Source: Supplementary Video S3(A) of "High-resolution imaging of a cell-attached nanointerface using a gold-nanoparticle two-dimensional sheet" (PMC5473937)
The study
The authors culture cells on a coverslip coated with a two-dimensional self-assembled sheet of oleylamine-capped gold nanoparticles. Light confined by localized surface plasmon resonance at the sheet excites fluorophores close to the substrate. They compare such images with those taken on bare glass, and at different illumination angles.

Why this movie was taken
It is part of the live-cell test of the method. Living NIH-3T3 mouse fibroblasts stably expressing Venus-paxillin (the fluorescent signal, shown in grey; paxillin is a focal adhesion protein) were seeded overnight on a sheet covered with 10 nm of SiO2 and filmed at 37 °C. Single panel, TIRF microscope, 514 nm laser at 1 mW, incident angle 75° (part B of the video uses 0°). Exposure 10 s and stated interval 10 s; whether the interval includes the exposure is unclear. Ten frames, played at 3 frames/s, no image processing. No clock or scale bar is visible.

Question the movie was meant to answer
Where is the paxillin signal in living cells on this substrate, what shape does it have, and does it change over time?

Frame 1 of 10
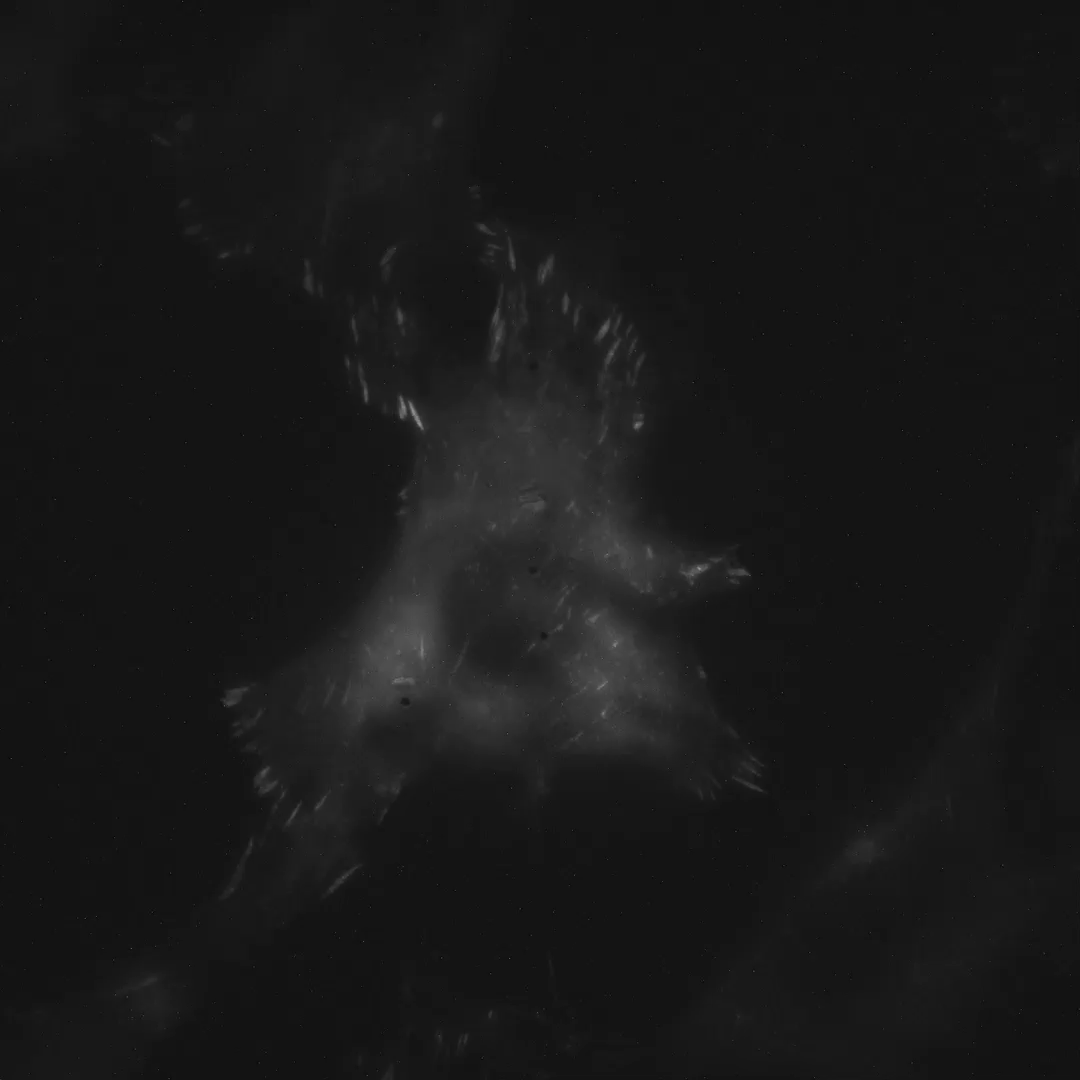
These fibroblasts hold the substrate through focal adhesions, where integrins grip extracellular matrix and, via talin, vinculin and other proteins, connect to contractile actin bundles. Paxillin is a scaffold on the cytoplasmic side that recruits signalling proteins such as FAK. In osteoblasts, GFP-paxillin in mature adhesions recovers after bleaching with half-times of about 8 s and 53 s [PMC3460167], while whole adhesions grow, slide or disassemble over minutes. Ten 10 s exposures, covering roughly 100 to 190 s, can therefore catch changes in plaques but blur faster exchange.

The central cell is already well spread and anchored. Venus-paxillin is concentrated in slender, elongated plaques fanned along its broad lobe and clustered at the tips of its other extensions, with smaller ones under the body. Plaques point different ways in different parts of the cell, so drift during the exposure cannot be what stretches them. Their length and shared local alignment suggest mature adhesions pulled by stress fibres, though actin is unlabelled. The inward-curving edges between anchored corners also fit contractile tension. Diffuse signal around a darker central oval is probably cytosolic paxillin in thicker cytoplasm surrounding the nucleus, so excitation or scattered light apparently reaches beyond the adhesion plane. Neighbouring cells are dimmer, perhaps from lower expression or weaker illumination. One frame cannot show which edge is advancing.

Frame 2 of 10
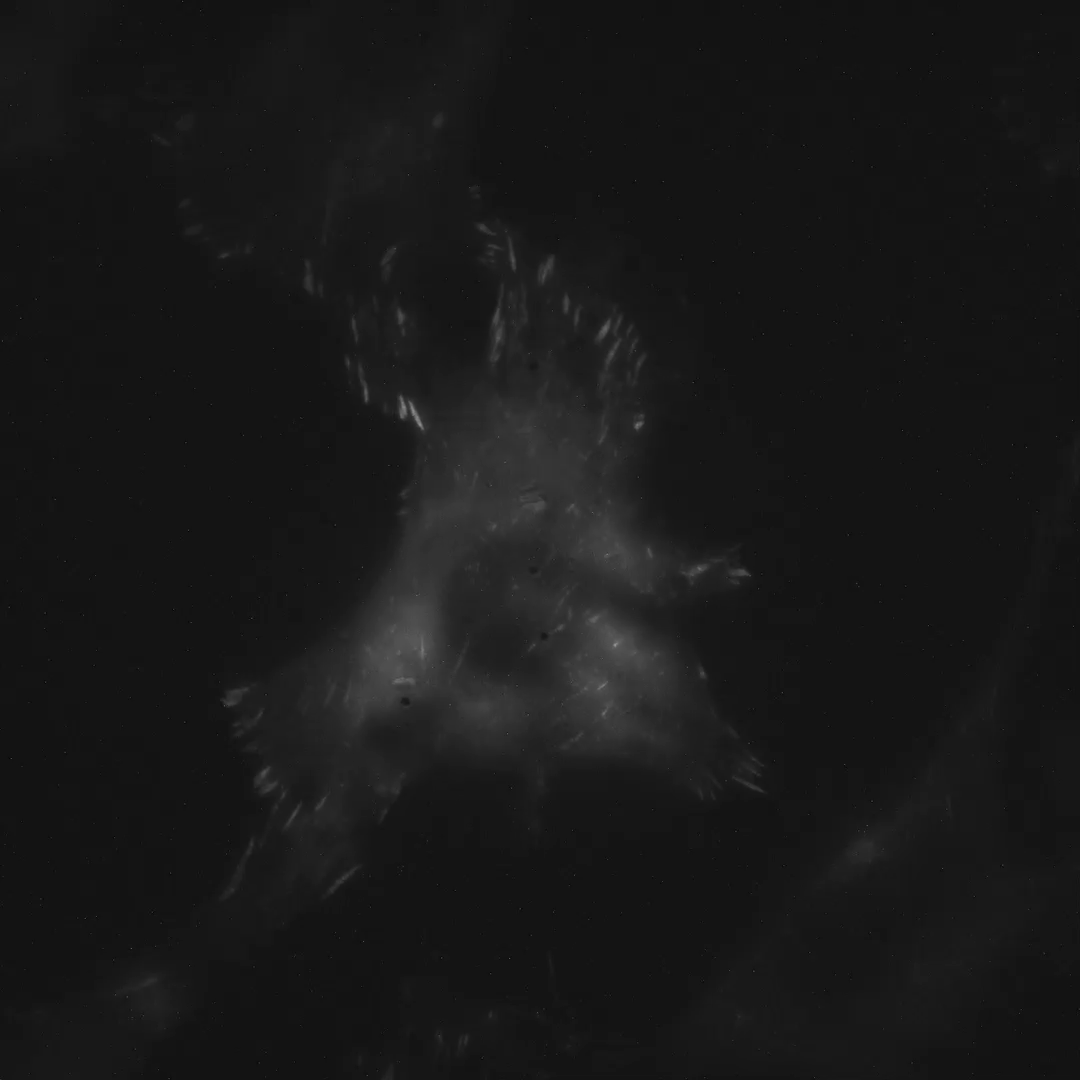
The fibroblast starts to let go along its side arm while keeping its main grip over this 10-20 s step. The arm's inner paxillin plaques lose more than a quarter of their contrast without moving, and small plaques near the arm's base dim by about a fifth, yet the tip plaque is unchanged. Plaques across the cell as a whole fall by only a few per cent, so the loss is local: the inner contacts are shedding paxillin, or the arm is rising from the sheet. Uniform bleaching would not single them out.

The long plaques along the broad lobe and at the corner tips keep their positions, lengths and orientations, as expected if mature adhesions remodel over minutes. Stable plaques need not mean static molecules: Venus-paxillin may be exchanging with the cytosol while binding and release stay balanced, which this signal cannot reveal.

Beside the nucleus, the diffuse signal is subtly redistributed, probably because thick cytoplasm or the ventral membrane shifted rather than because new adhesions formed. A faint process at the concave lower edge reaches a little further out, with no distinct plaque at its tip. One step cannot separate a real extension from fluctuation, and the cell has not visibly advanced.

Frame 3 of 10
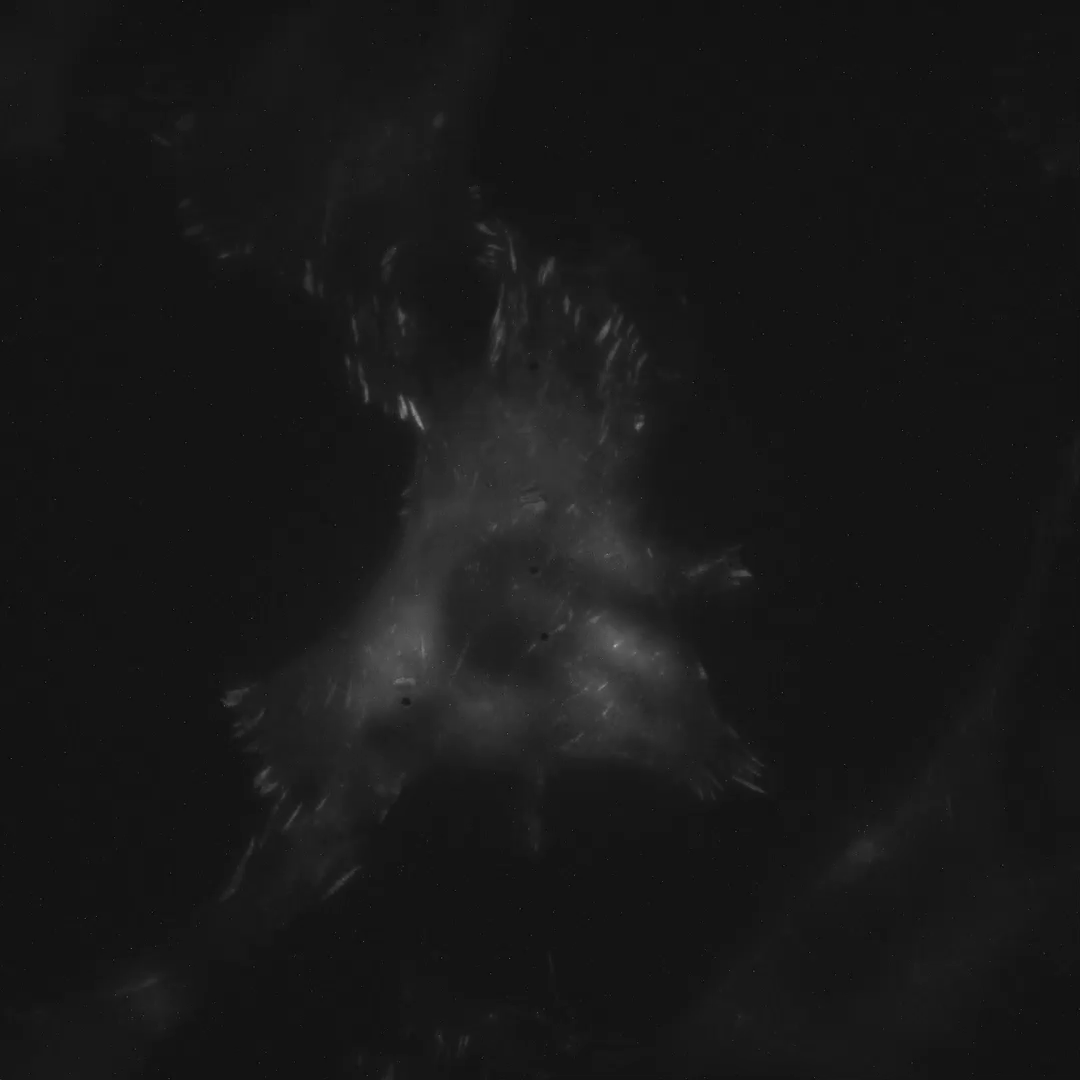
The fibroblast keeps its main anchorage while remodelling locally. The faint process at the concave lower edge lengthens again in the same direction, so a real extension now looks more likely than fluctuation. A small streak of Venus-paxillin gathers just behind its end, so the cell is probably pushing out a thin protrusion, perhaps by actin polymerisation, and may be starting a first contact there. Ahead of the broad lobe's side plaques, a faint patch also emerges, as if thin lamella were reaching or settling onto the sheet.

In the side arm, the inner plaques lose another two fifths of their contrast, while the tip plaque holds or brightens slightly. This uneven loss argues against uniform bleaching. Paxillin may be leaving the inner adhesions as they disassemble, but the diffuse signal at the arm's base also fades, so local thinning or lifting of the cell could contribute. Beside the nucleus, the diffuse signal gathers into a brighter patch while the plaques within it stay in place, which fits cytoplasm or membrane shifting over fixed contacts better than new adhesion assembly.

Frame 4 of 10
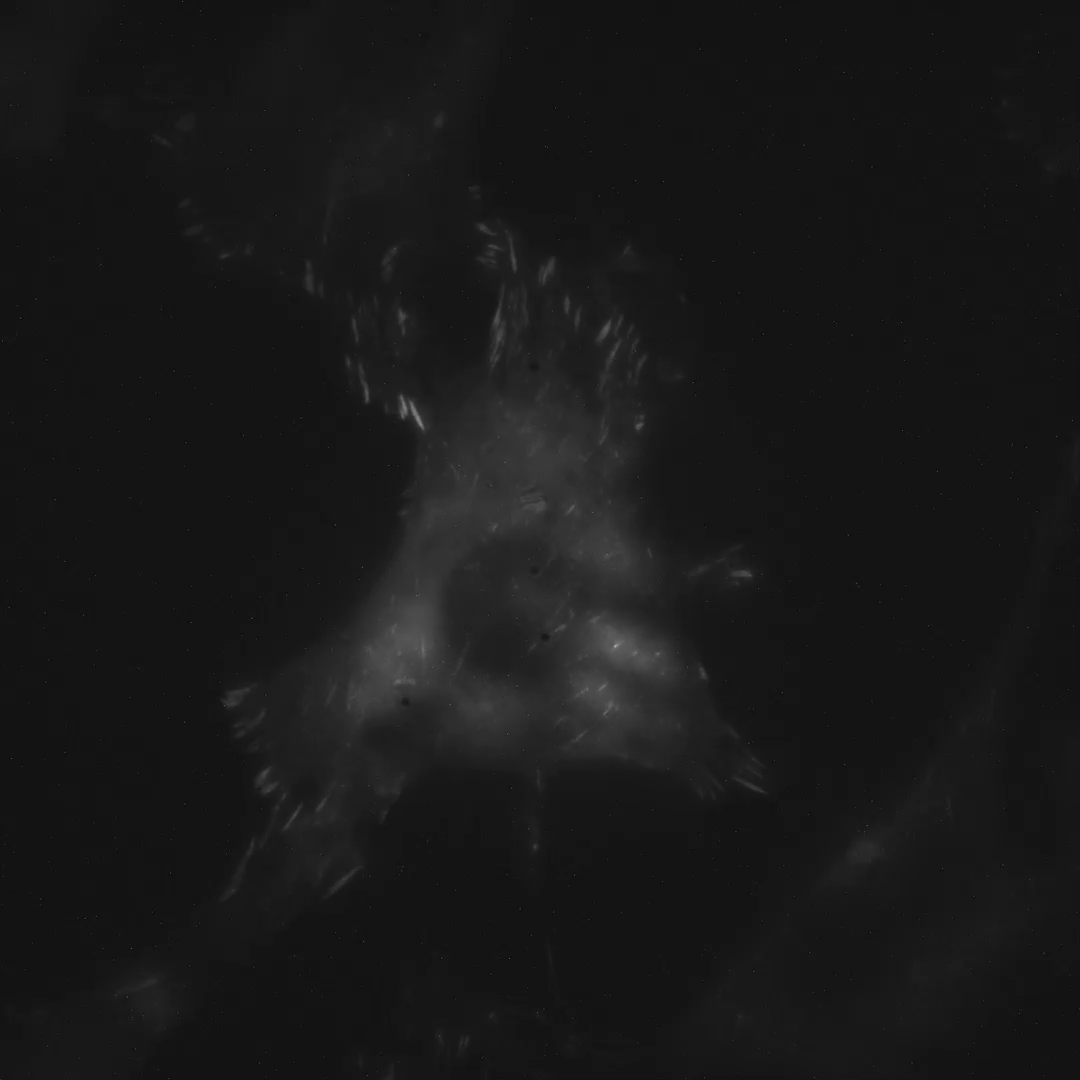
The fibroblast appears to be making new contact along its thin process. The Venus-paxillin streak near its end condenses into a compact, brighter spot that stays put, while a faint front of the process advances well beyond it. Paxillin is an early arrival at nascent adhesions in other migrating cells, so this is probably a young contact left behind the growing tip; a folded patch of membrane pressed closer to the sheet could look similar until the spot proves stable.

Beyond the outer plaques of the broad lobe, the side patch brightens and a second one appears at another corner, each with a small bright point at its outer end, while the established plaques stay put. The cell may be extending or lowering a thin lamella ahead of its anchors, although patches this dim could also be transient ruffles.

The side arm's inner plaques lose a further third of their contrast, and the small plaque at its base dims too, but the tip plaque holds, so the release has not spread to the tip. Beside the nucleus, diffuse signal now separates more clearly into patches over unmoved plaques, again favouring shifting cytoplasm or membrane height.

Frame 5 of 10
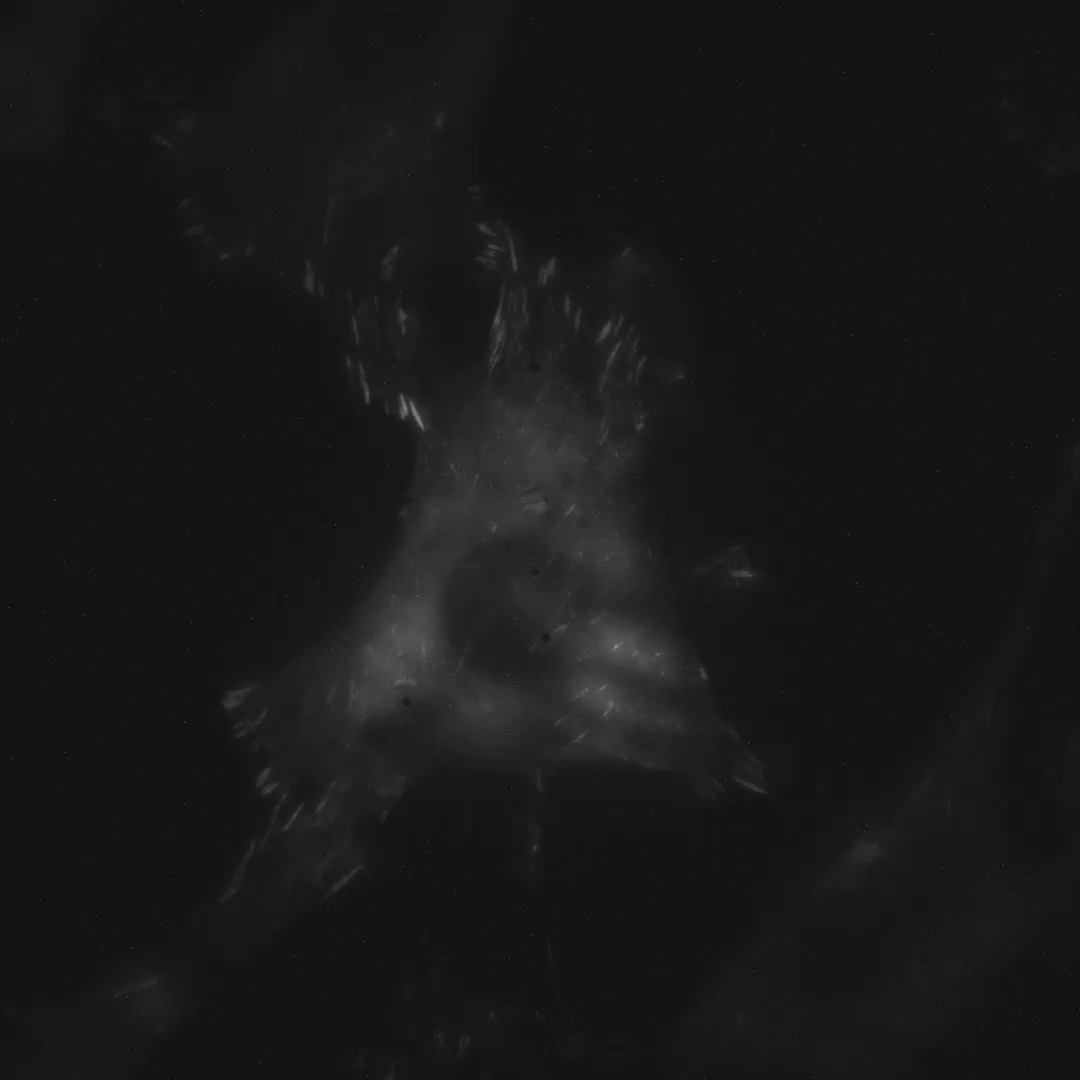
The fibroblast goes on loosening its hold along the flank that carries the side arm. The arm's inner paxillin plaques fade again, to under a fifth of their starting contrast, and a small plaque on the body edge near its base nearly disappears as the diffuse signal there weakens. The tip plaque persists. Adhesion disassembly together with thinning or lifting of the flank would explain this; bleaching alone would not, because most plaques elsewhere have dimmed only modestly.

The thin process keeps its compact paxillin spot in the same place and at full strength, which supports a real, if young, adhesion. Its front hardly advances in this step. A straight, faint process reaching up from the neighbouring cell opposite lengthens slightly, so the gap between the two still narrows.

Beyond the broad lobe's outer plaques, the bright points at the two corners grow into short streaks within their faint patches. The cell is probably anchoring thin lamella there with new adhesions, though folded membrane remains possible. Beside the nucleus, diffuse bands shift again over fixed plaques.

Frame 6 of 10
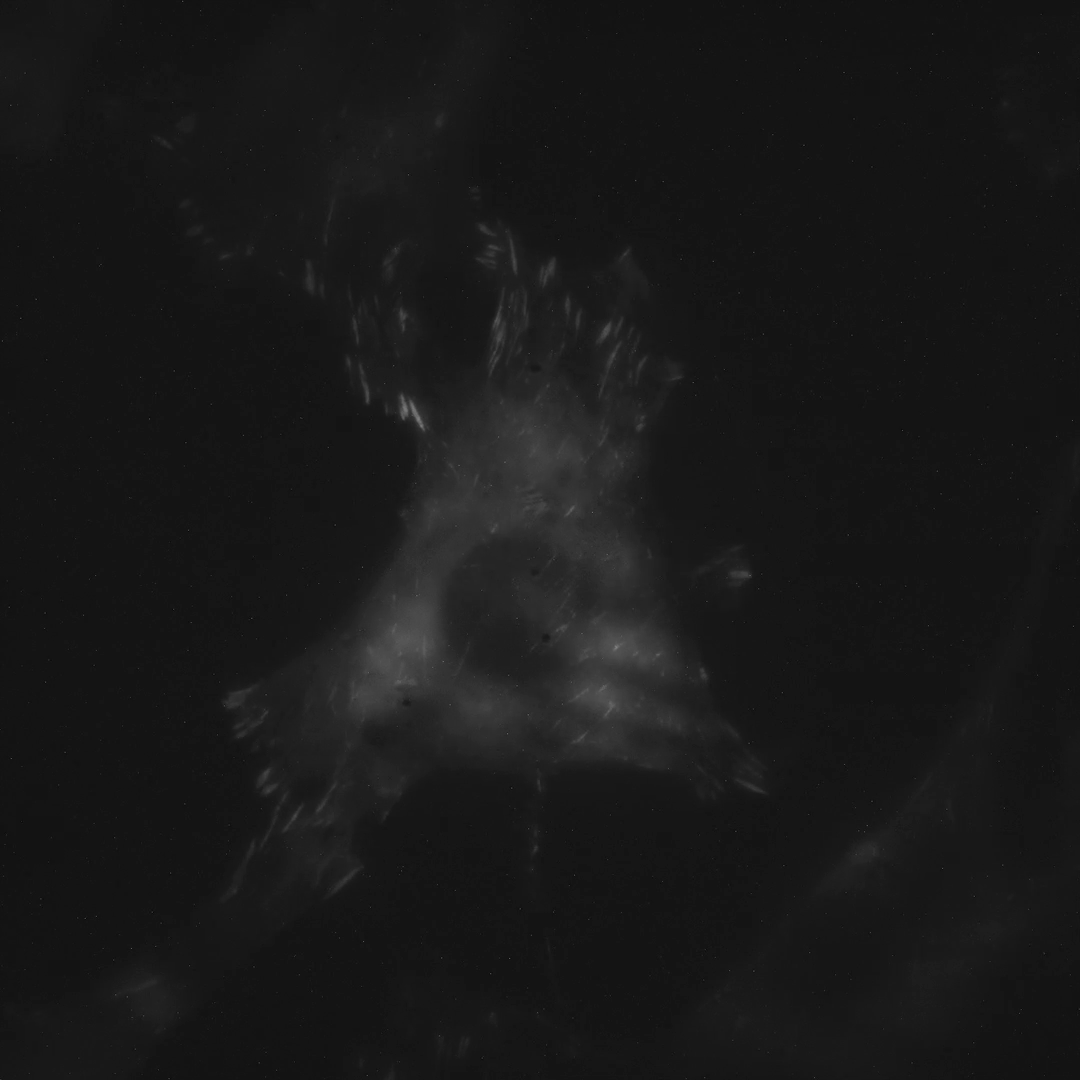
The fibroblast reshapes its thin margins while its main anchors hold. Ahead of the broad lobe's outer plaques, the faint patches become pointed membrane corners, each ending in a short Venus-paxillin streak that is still brightening. This favours lamella settling onto new small adhesions over a passing ruffle.

The process at the concave edge advances again after its pause. Its front becomes a fine, faint strand that nearly reaches the process of the neighbouring cell, while the paxillin spot behind it keeps its place. A second, smaller spot closer to the body also stands out, so the process is probably pinned at a few points as its tip explores.

In the tapered arm on the far side of the nucleus from the lobe, a plaque trails a thin paxillin streak further toward the cell centre. An adhesion elongating along a tensed fibre would look like this, although fine detail is also better resolved in this frame.

The side arm's tip plaque holds. The notch between the arm and the lower flank begins to fill with diffuse signal, so cell body is probably spreading or settling there as the arm detaches. Beside the nucleus, the diffuse bands soften over unmoved plaques, as expected from changes in cell height rather than adhesion turnover.

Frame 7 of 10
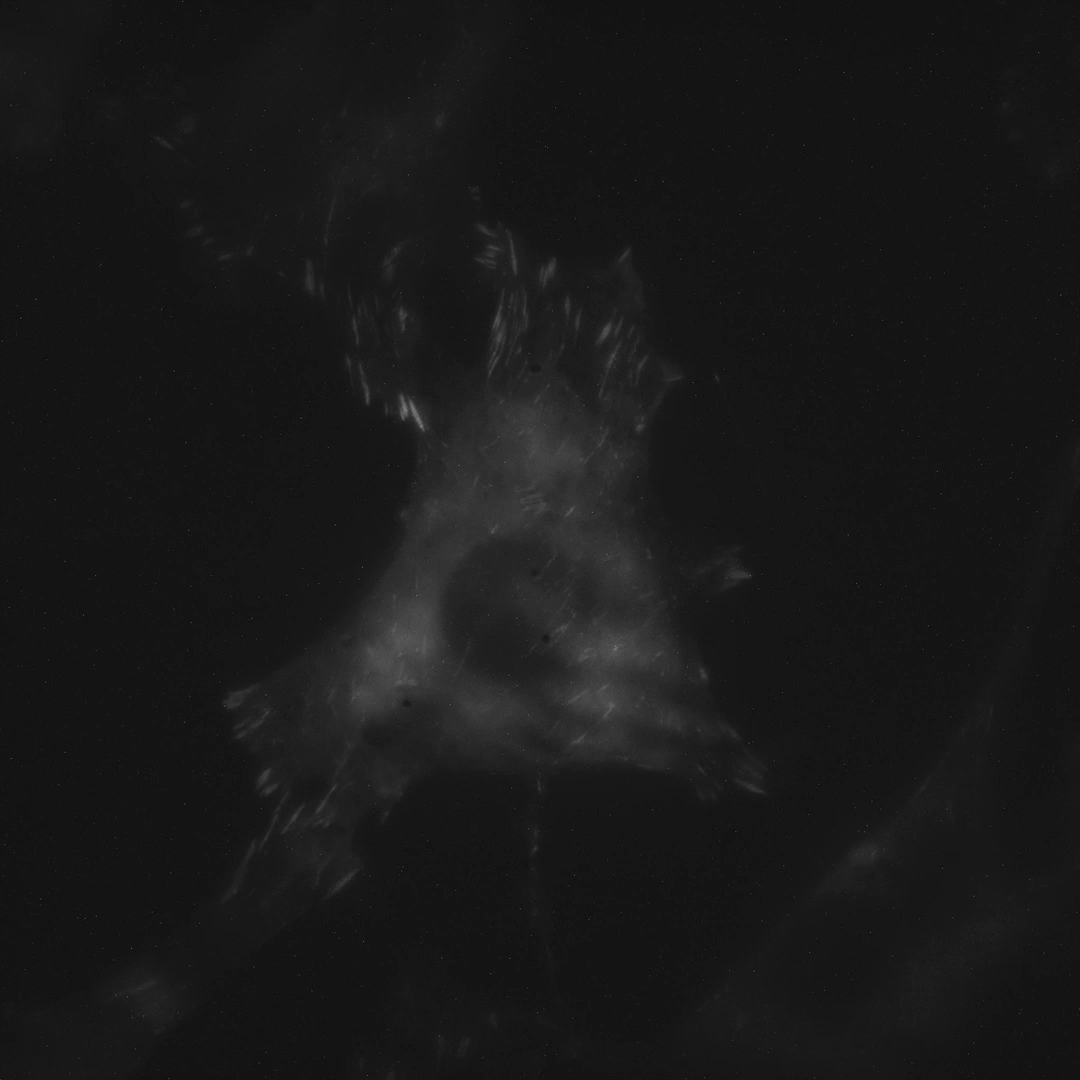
The fibroblast's thin process now meets the one from the neighbouring cell: a continuous faint strand bridges the gap, with a slight swelling where the advancing front was. Whether the membranes touch or merely overlap cannot be told. The two paxillin spots near the body stay where they were, which supports small contacts holding the strand.

Along the side-arm flank, release begins to reach the arm's tip. The tip plaque stays in place but loses about a fifth of its Venus-paxillin contrast, so it may be starting to disassemble; membrane tilting away from the sheet could also dim it. Behind the arm, the body edge fills the former notch and small new paxillin streaks appear on it, so the cell is probably settling onto a straighter, newly anchored margin.

At the broad lobe, the pointed corners stay put while the margins joining them become more distinct and curve inward. Thin membrane is probably being drawn taut between attached points. Beyond the side corner, a small paxillin spot brightens on a very fine line that runs away from it past the side arm's side of the cell; this is probably a thin process or fibre, its origin unclear.

Beside the nucleus, the diffuse bands dim and flatten over plaques that keep their positions, again suggesting changing cell height.

